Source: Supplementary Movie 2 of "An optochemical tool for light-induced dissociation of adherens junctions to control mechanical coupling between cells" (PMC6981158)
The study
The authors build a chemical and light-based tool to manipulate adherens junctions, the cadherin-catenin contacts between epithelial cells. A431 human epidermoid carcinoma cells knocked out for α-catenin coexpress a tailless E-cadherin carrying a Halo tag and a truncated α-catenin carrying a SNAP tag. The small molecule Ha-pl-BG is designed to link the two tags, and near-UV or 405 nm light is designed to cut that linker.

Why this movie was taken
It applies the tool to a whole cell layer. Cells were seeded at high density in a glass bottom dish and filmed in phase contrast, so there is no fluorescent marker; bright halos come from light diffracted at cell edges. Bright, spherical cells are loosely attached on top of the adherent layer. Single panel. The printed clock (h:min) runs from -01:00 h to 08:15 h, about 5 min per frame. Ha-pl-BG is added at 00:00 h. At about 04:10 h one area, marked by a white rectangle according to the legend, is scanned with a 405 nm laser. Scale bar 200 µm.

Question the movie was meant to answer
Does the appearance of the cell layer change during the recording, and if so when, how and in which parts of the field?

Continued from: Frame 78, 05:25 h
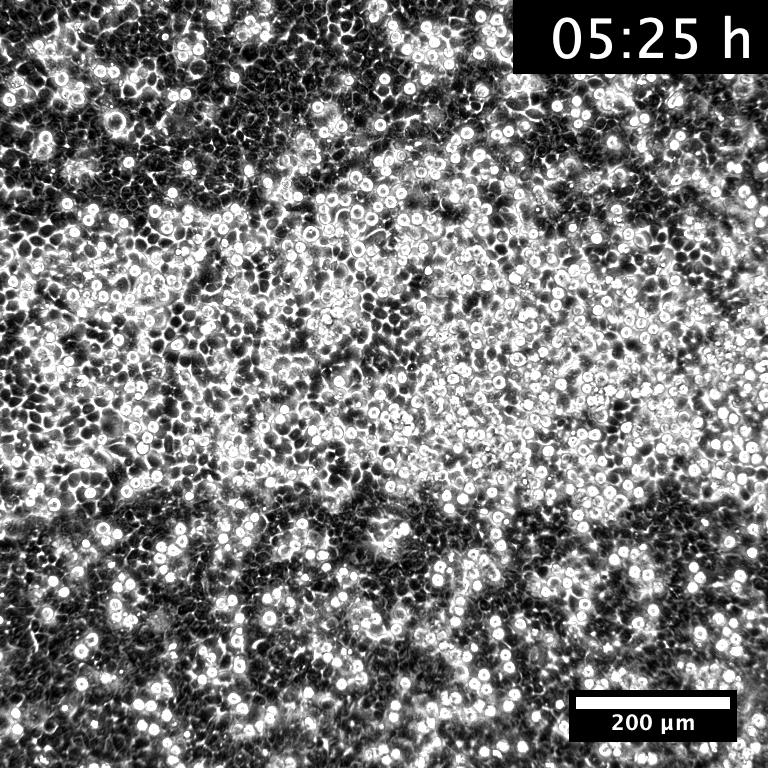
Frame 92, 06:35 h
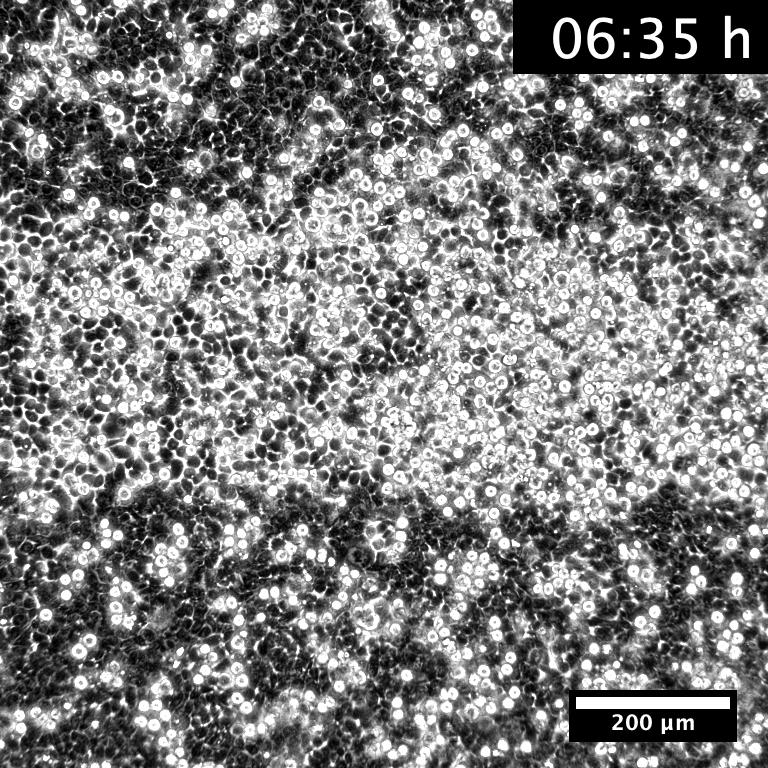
The uncoupled cells still show no recovery 2 h 20 min after illumination. Adherent cells across the band keep thick rims and continue to shift, exposing new groups among the overlying spheres. Over a similar time after linker addition, cells had already built joined patches, so new or spare tags are evidently not restoring enough bridges. The persistence fits capped tags; in a companion movie of linker-treated cells cut at 350 nm, α-catenin likewise did not return to contacts for six hours. Depleted linker or lasting light damage is not excluded.

The border with the coupled sheet moves by little more than 10 µm, so neither state is visibly invading the other. Coupling is probably decided within each cell by its intact linker. Outside, however, both flanks brighten slowly: more spheres stand out on top, and some outlines, most clearly above the band on the left, look coarser. The coupled sheet is no longer gaining cohesion and may be giving up a little.

Above the band on the left, a large cell that has rounded up splits into smaller round bodies between 05:35 and 05:40, and three are visible by 06:05. Two of them seem to merge again at about 06:25 into one large round cell with a small sphere beside it. This resembles a division that began and partly failed, though overlapping cells could look similar.

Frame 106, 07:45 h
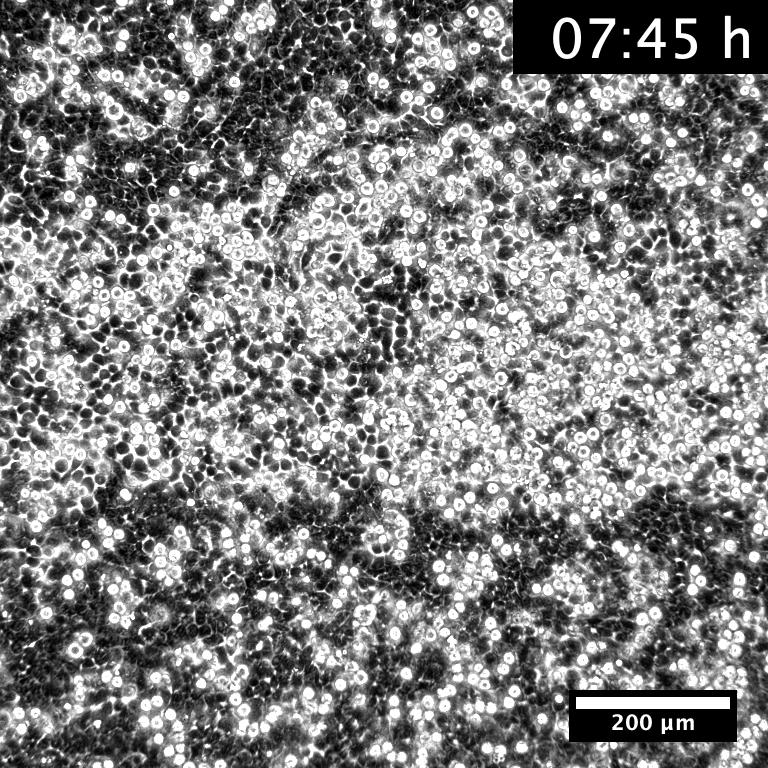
The uncoupled cells remain loosely joined three and a half hours after illumination, with thick rims persisting across the band and no finely lined mosaic returning. They keep rearranging: near the centre, the exposed patch of thick-rimmed cells lengthens into a column as overlying spheres part, showing that they remain motile and mostly attached.

At the upper border, left of centre, some cells become elongated and line up in curved rows, gradually from about 07:00 and most clearly by 07:35. They may be stretched between the coupled sheet, which can transmit pull, and the freed cells, which yield, or be moving together around an overlying cluster. Tension is not measured, so this remains a guess.

Outside the band the slow brightening continues on both sides, while the band itself does not brighten, so a change of illumination is unlikely. More spheres lie over the sheet and outlines coarsen, most clearly above the band on the left and in the centre, where the border now blurs, and to a lesser degree below it. Finely lined mosaic still covers much of both flanks, so coupling is mostly kept. Linked proteins turning over, or cells being pushed out of a crowded sheet, could each explain the drift.

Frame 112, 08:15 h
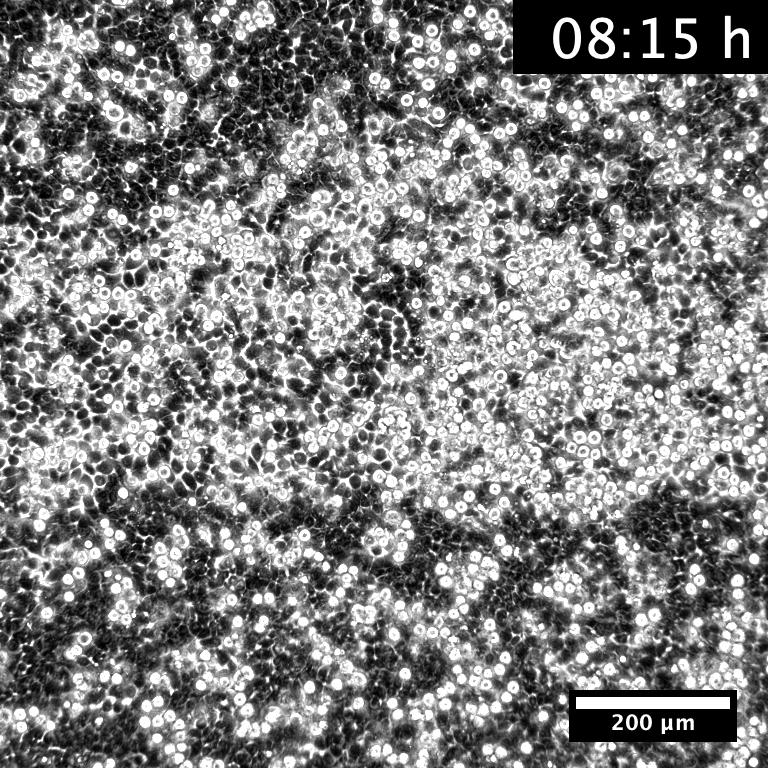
The uncoupled cells end the recording still loosely joined, four hours after illumination. Thick rims persist across the band and no finely lined mosaic returns. Adherent cells still shift by small steps, and the exposed column near the centre remains, so most freed cells are motile and attached.

The curved rows of elongated cells at the upper border become shorter and less distinct by 08:15. That suggests a passing arrangement, perhaps cells moving around the overlying cluster, and gives little support to my idea of sustained stretching. The coarsening outside does progress, above the band most of all and slightly below it, so the contrast between the freed band and its surroundings keeps fading even though the lower border is still readable. The fade comes from the coupled sheet loosening a little or gathering spheres, not from the band recovering.

Over the whole movie, cohesion appeared only after Ha-pl-BG, built over hours, and was lost across one recording gap where light fell. This fits a cadherin–α-catenin bridge that the sheet continuously needs. This movie has no illuminated control with an uncuttable linker, but a companion movie by the same authors does: those cells keep their junctions after 350 nm light, which argues against light itself as the cause.

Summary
Epithelial cells cohere when E-cadherin, which binds the neighbouring cell, is tied through α-catenin to actin. These A431 cells carry the two halves as separate proteins, and Ha-pl-BG is designed to join them. Before linker (-01:00 to -00:05 h), the cells shuffled as a crowded, thick-rimmed layer beneath many loose spheres. After addition at 00:00 h, they showed no change at 00:05 h. They began to flatten against each other in patches from about 00:35 to 00:45 h; about half the total loss of halo brightness had occurred by 01:30 h and nearly three quarters by 02:00 h. By 03:10 h they had formed a largely continuous mosaic of small, closely fitted cells, close to the plateau held until 04:05 h. Many overlying cells compacted or probably joined the sheet. After 405 nm light at about 04:10 h, the cells in a central band had regained thick rims by 04:15 h, and they stayed loosely joined and motile until 08:15 h. The sheet outside mostly kept its contacts, but on both sides it slowly gathered spheres and coarser outlines, most clearly above the band.

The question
Yes, the layer changes, and the movie answers when, how and where clearly. The cells change twice. First, across the whole field, their bright outlines thin into a fine mosaic between about 00:35 and 04:05 h, fastest before 02:00 h (compare -01:00, 01:05 and 03:10 h), though some rimmed cells and spheres remain. Second, in the illuminated band and some 15 to 35 µm beyond parts of its edge, thick rims and crowded spheres return by 04:15 h and persist (05:25 and 08:15 h). A third, weaker change is the slow brightening of the unilluminated flanks after 04:15 h. The molecular cause is answered only partly: phase contrast shows cell shape, not junction proteins, and this movie has no illuminated control without cleavable linker. Companion movies help: α-catenin leaves contacts when the linker is cut, and junctions made with an uncuttable linker survive 350 nm light.

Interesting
First, overlying spheres become fewer as the sheet coheres, crowd the illuminated band again after light, and later increase outside it too. Coupling may let surplus cells integrate, and loosening or crowding may release them. I am fairly sure of the change, but unsure whether cells enter the sheet or merely compact. Sparse nuclear labelling with three-dimensional tracking would tell.

Second, the cells take hours to build cohesion but lose it across a single gap of the recording. The clock gives ten minutes, yet unlit cells changed in that gap as much as they usually do in well over an hour, so the true speed is uncertain; a companion movie shows one contact opening within about 2 min. Contacts may have to recruit one another, whereas existing cortical tension rounds cells at once. That cause is a guess. Imaging both tagged proteins at short intervals while inhibiting myosin II or Arp2/3 would test it.

Third, cutting does not fully restore the starting state. Freed cells look thick-rimmed again, but rearrange at the pace of the coupled sheet, about half that before linker. Meanwhile the border stays within about 25 µm, so neither state sweeps into the other. Cohesion may depend on each cell's own intact linker, and the early restlessness may partly reflect cells settling after seeding. I am moderately sure, since spheres obscure parts of the layer. A parallel dish without linker, and fresh linker added after light, would test both ideas.

